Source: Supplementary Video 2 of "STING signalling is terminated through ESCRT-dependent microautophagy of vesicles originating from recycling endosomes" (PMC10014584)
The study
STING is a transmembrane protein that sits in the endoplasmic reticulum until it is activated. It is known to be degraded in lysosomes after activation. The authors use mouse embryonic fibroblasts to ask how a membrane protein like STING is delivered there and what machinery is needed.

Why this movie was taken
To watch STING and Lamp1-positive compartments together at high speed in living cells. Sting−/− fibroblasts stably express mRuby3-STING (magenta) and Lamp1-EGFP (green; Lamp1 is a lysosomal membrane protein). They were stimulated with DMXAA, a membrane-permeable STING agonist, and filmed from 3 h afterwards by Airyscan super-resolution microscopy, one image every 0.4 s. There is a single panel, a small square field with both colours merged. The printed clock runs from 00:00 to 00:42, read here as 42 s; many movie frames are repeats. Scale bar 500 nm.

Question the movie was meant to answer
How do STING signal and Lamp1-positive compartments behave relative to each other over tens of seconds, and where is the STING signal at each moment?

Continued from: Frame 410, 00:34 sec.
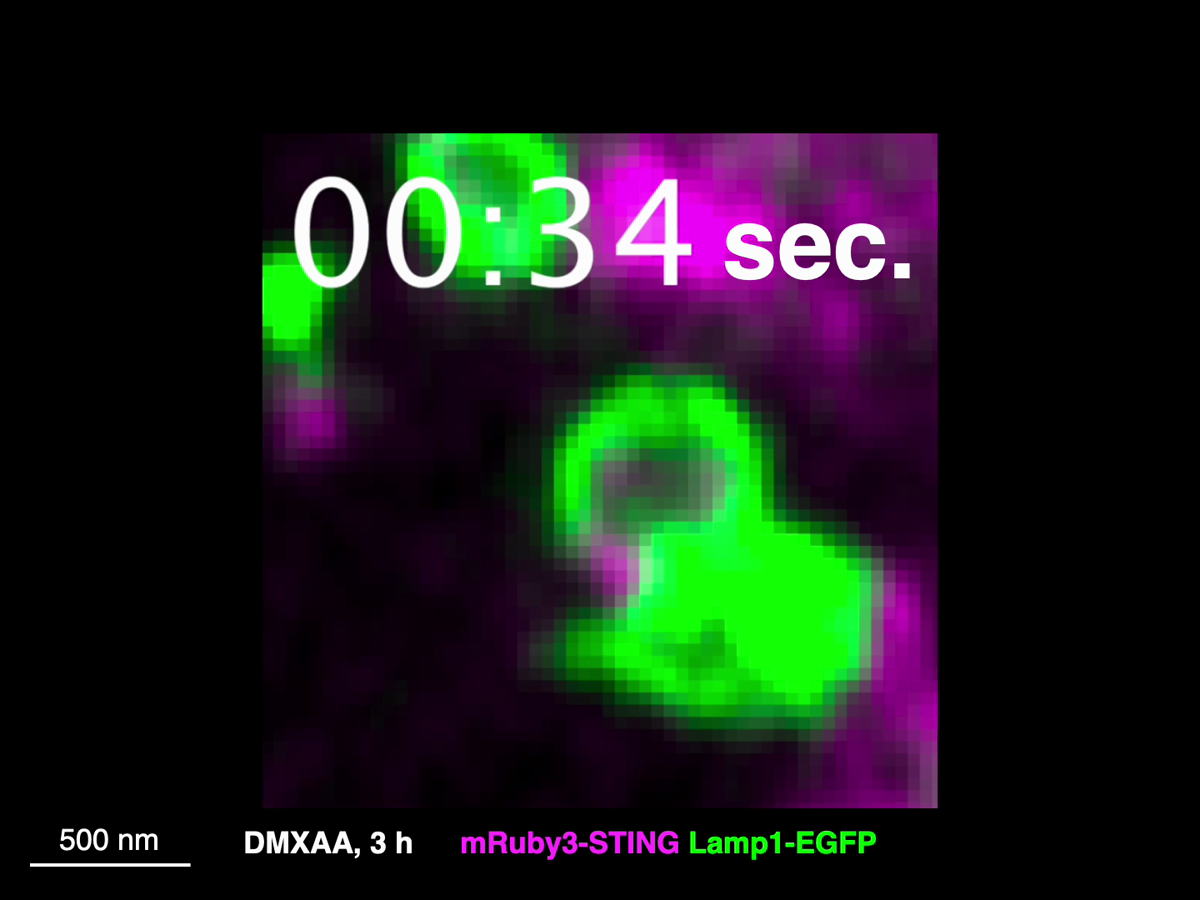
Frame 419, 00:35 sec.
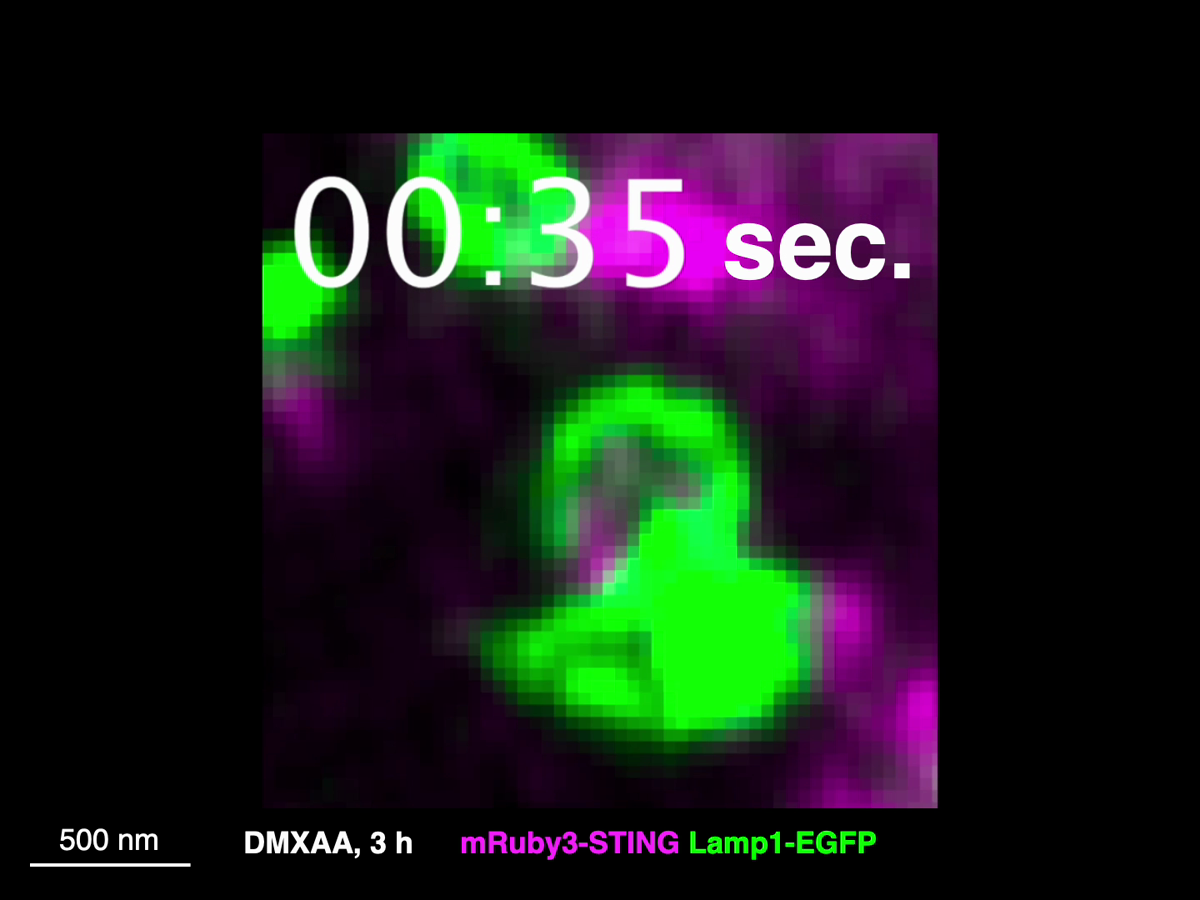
The STING cap passes from the cytoplasm-facing pocket to the lumenal side of the ring's rim, largely because membrane moves around it. Around the change to 35 s STING shifts only some 30 nm toward the far side of the ring, while pale Lamp1 comes to lie along its outer side, and the cap briefly joins the weak STING in the lumen. By the end it is a thinner, dimmer streak between that Lamp1 arm and the second lysosome, with its lower end still at a narrow opening. Membrane closing around a vesicle would fit, but the second lysosome also slides nearly 200 nm beneath the ring and its Lamp1 edge wedges upward, so it may have pushed or tilted the cap inward. STING still shows no visible spread around the rim, so free mixing remains unsupported.

The STING structure on the second lysosome's outer edge follows that slide, staying compact with thin Lamp1 overlap, which strengthens the case for a tether. The hollow reopens and divides around a Lamp1 patch, so its shrinkage at 34 s was not a lasting closure.

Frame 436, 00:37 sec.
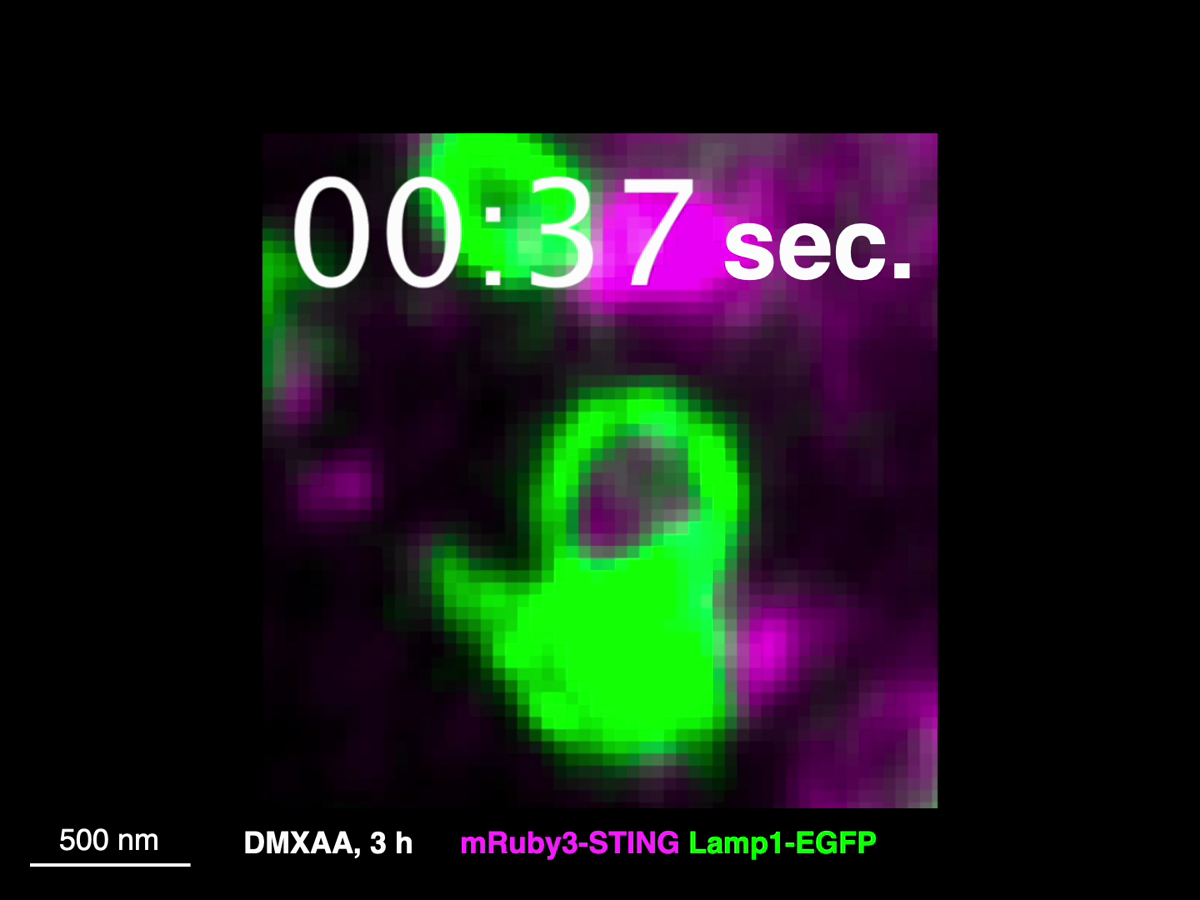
The ring-shaped lysosome now shows STING inside an unbroken Lamp1 outline, the best candidate for whole uptake so far. The narrow opening left at 35 s is bridged by pale overlapping signal early in the 36th second, then by strong Lamp1, as STING moves a further 70 nm or so inward. The former cap becomes a dimmer patch just inside the closed side and stays there to 37 s, with no STING left outside that part of the rim. Membrane folding around a vesicle and sealing behind it would predict this.

The account does not balance, however. The lumen gains less STING than the cap loses and is no brighter than it was at 4 to 6 s, when nothing had closed. The missing STING may have left the focal plane, or it may lie under the second lysosome, which has swung to within about 40° of the cap and whose strong Lamp1 would hide dim STING. The neighbour, rather than the ring's own rim, may therefore be what covers the gap, and closure has lasted only about a second.

The second lysosome draws together, losing its hollow, and extends a tapered arm toward the cytoplasm, probably under motor pull. Its opposite edge retreats about 250 nm and the outer STING structure follows, compact and barely overlapping Lamp1, further supporting a tether.

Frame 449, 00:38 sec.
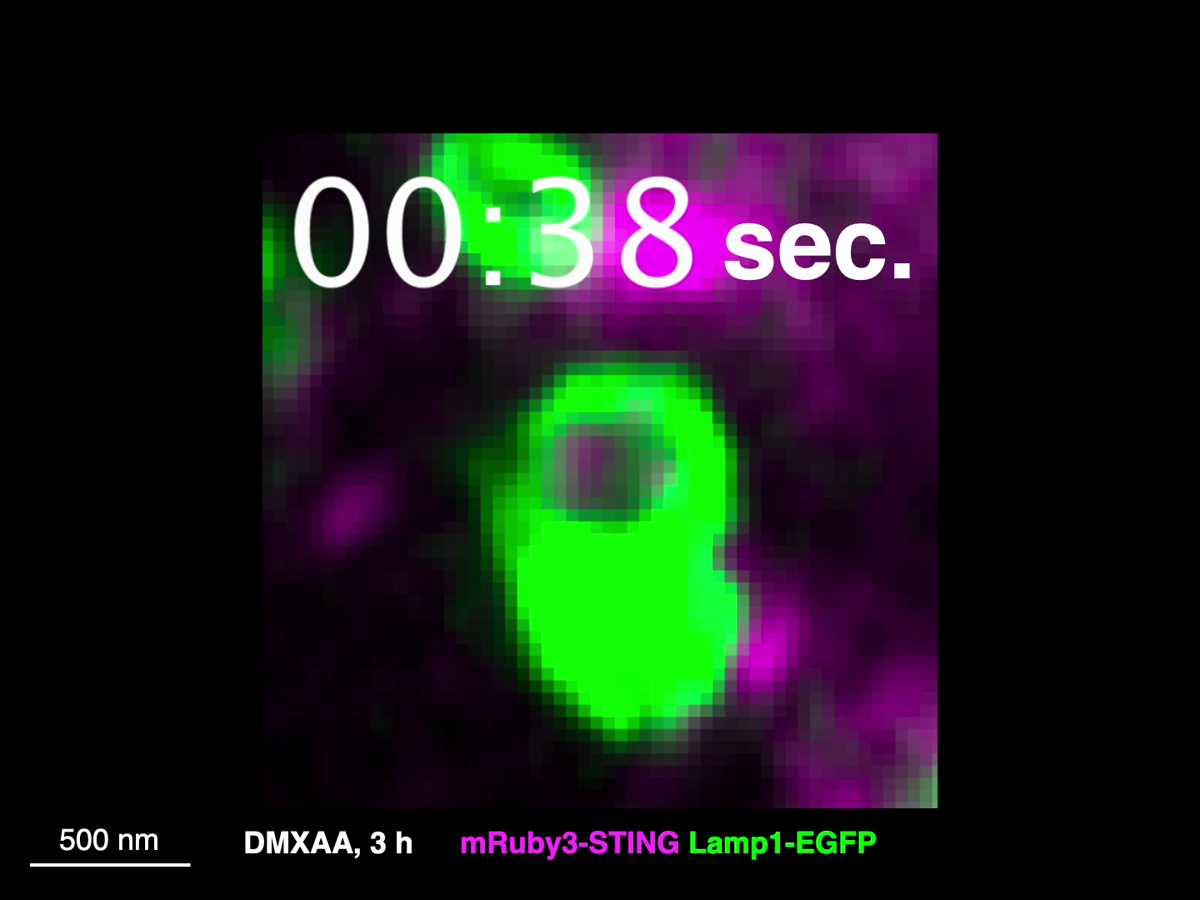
STING stays within the Lamp1 outline as the two lysosomes pack together, extending apparent closure to roughly two seconds. No STING reappears outside the ring's formerly open side. This fits whole uptake but adds only modest support, because the inner STING gets no brighter and the neighbour still covers the side where the cap last sat. The patch is no longer fixed where the cap was: it fades, spreads and shifts from the lower corner of the lumen up along the inner rim as the second lysosome's Lamp1 edge rises beneath it. Mobile lumenal material would do this, although STING above or below the lumen could look similar.

Lamp1 haze also occupies part of the shrinking lumen. It could be membrane wrapped around the STING, but rim tilting into focus is at least as likely.

The second lysosome's arm shortens early and is gone by 38 s, merging with the shared outline, so it was a transient extension. The outer STING structure stays compact against that lysosome as its edge bulges outward, again consistent with a tether without mixing.

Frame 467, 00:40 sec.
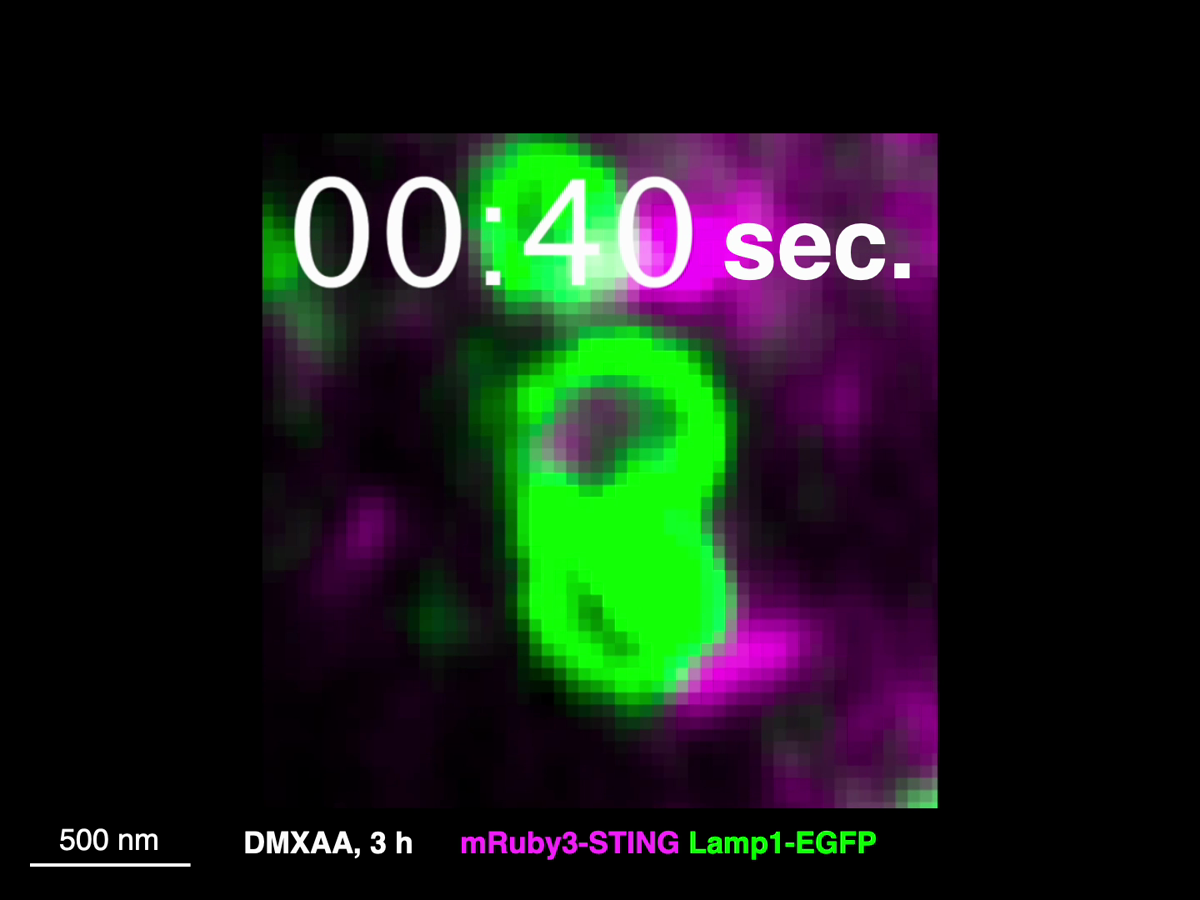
The ring-shaped lysosome keeps its STING enclosed, extending the apparent closure to about four seconds, so the inward position has outlasted the earlier reversible episodes in which STING still sat in an open gap. STING gathers against the inner rim until about 39 s, spreads as a haze across the lumen, then partly regathers lower along the same side. Mobile lumenal contents fit this better than a fixed membrane patch. However, the Lamp1 rim beside it becomes thin and pale after 39 s, so the seal is not certain, and STING above or below the lumen remains possible. STING neither emerges there nor visibly fills the rim, where dim signal would be hidden by Lamp1.

The STING structure outside the second lysosome is no longer compact. It brightens and broadens, and by 40 s lies as a streak along the Lamp1 edge, overlapping it at one end. It could be a tethered carrier flattening against the membrane, or a second carrier arriving; neither shows entry. The two lysosomes shift together by more than 100 nm, a narrow slit reopens in the second, and the waist between them is visible again, so close packing at 38 s was not fusion.

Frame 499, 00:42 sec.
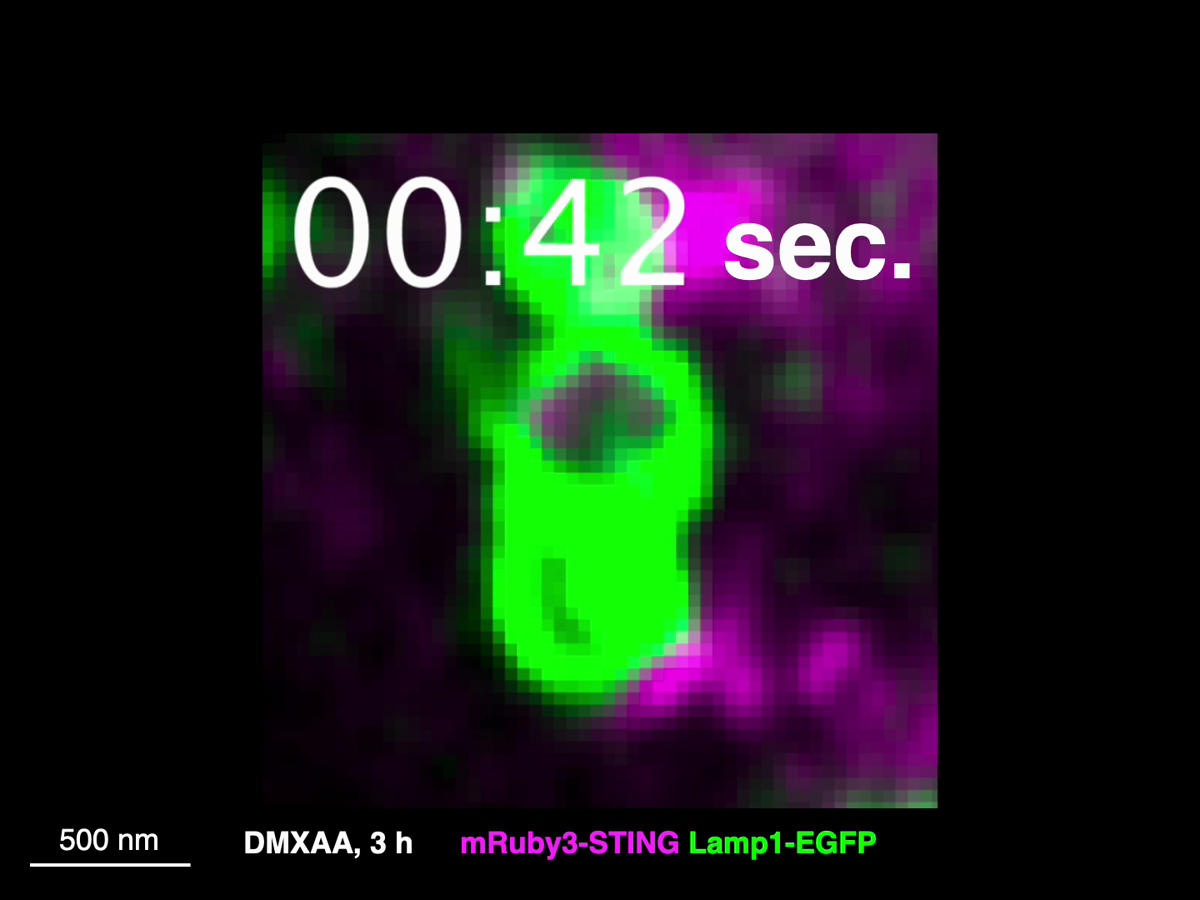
The ring-shaped lysosome retains STING to the end of the movie, about six seconds after apparent closure. STING shifts and spreads within the lumen, mostly toward the thin, pale stretch of rim, but none emerges there. The sustained inward position favours a STING patch or vesicle taken inside over a cap still sitting at the surface. Spread into the rim is a weaker test now: the cap is gone, and STING diluted around the membrane would be too dim to show under bright Lamp1. The pale stretch strengthens near 41 s but is weaker again at 42 s, so sealing is unproven, and STING above or below the lumen could look similar.

Outside the second lysosome, the STING streak resolves into two puncta, one overlapping Lamp1 at the contact, and another appears farther out from about 41 s. Several clustered carriers therefore explain the broadening at 40 s better than one flattening; none visibly enters.

A third Lamp1 compartment becomes joined to the ring by a narrow Lamp1-positive neck, with pale STING overlap beside it. This could be tethering or early fusion, but their lumens do not visibly merge.

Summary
STING activated by DMXAA leaves the ER, signals from post-Golgi membranes and is then shut off in lysosomes. Three hours after stimulation, one ring-shaped Lamp1 compartment carries a compact STING cap in a gap in its rim (0 s). Cap and gap move together, by about 140° around the ring over 35 s, so the cap is very likely attached. Apparent wrapping at 3–4 s reverses by 6 s, and the cap keeps thinning, regathering and changing sides until about 34 s. Weak STING lies inside the ring away from the cap in the first two seconds and again from about 13 s, well before the cap moves in. Around 35–36 s a second lysosome swings under the cap, STING moves about 100 nm inward and the Lamp1 outline closes. STING then shifts within the lumen until 42 s without visibly emerging. A second STING punctum dims at a neighbouring lysosome near 24 s as another STING signal slides to the same place, so its fate is unresolved. Other STING carriers touch that lysosome without visible entry.

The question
The movie answers this partly. STING sits at a gap in the Lamp1 rim for about 35 s, moving with the lysosome (0, 6 and 24 s). At 34 s it lies in a pocket open to the cytoplasm; by 36–37 s STING is inside a closed Lamp1 outline, and some remains there at 42 s. The cap persists for 35 s without dispersing, which argues against fusion with free mixing and favours inward movement of an intact STING vesicle or of a clustered patch; the movie cannot tell these two apart. After 36 s, dim STING in the rim would be hidden by bright Lamp1. The lumen also gains less STING than the cap loses. Sealing is unproven: part of the rim stays mostly pale, the neighbouring lysosome could cover the gap, and a single plane cannot exclude STING above or below. The movie does not identify the machinery.

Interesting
1. Wherever the cap sits, Lamp1 falls to about the level of the lumen's haze, and this poor stretch travels around the ring with STING for 35 s, although a true hole should leak. Lysosomal membrane there may exclude Lamp1, or the cap may sit in an indentation seen edge-on. I am confident of the gap, less of its cause. Test with a second membrane marker, a lumenal dextran and correlative electron microscopy.

2. The cap waits about 35 s, with reversals, then moves inward within two seconds, just as the second lysosome reaches it. The neighbour may have pushed or covered the cap, or closure may depend on a late step such as ESCRT assembly; ESCRT is needed for STING degradation in other cells (PMC9899276, PMC10267698). Confidence is low with one event. Image ESCRT proteins with STING in fast volumes, and block Vps4 or Tsg101 to see whether caps accumulate.

3. Weak STING inside the ring precedes the cap's inward move from the first seconds, so one lysosome may take in several carriers and degrade them slowly. Confidence is moderate to low because of depth. Photoconvert STING at the cap to separate new from older cargo, and inhibit lysosomal proteases to see whether lumenal STING builds up.

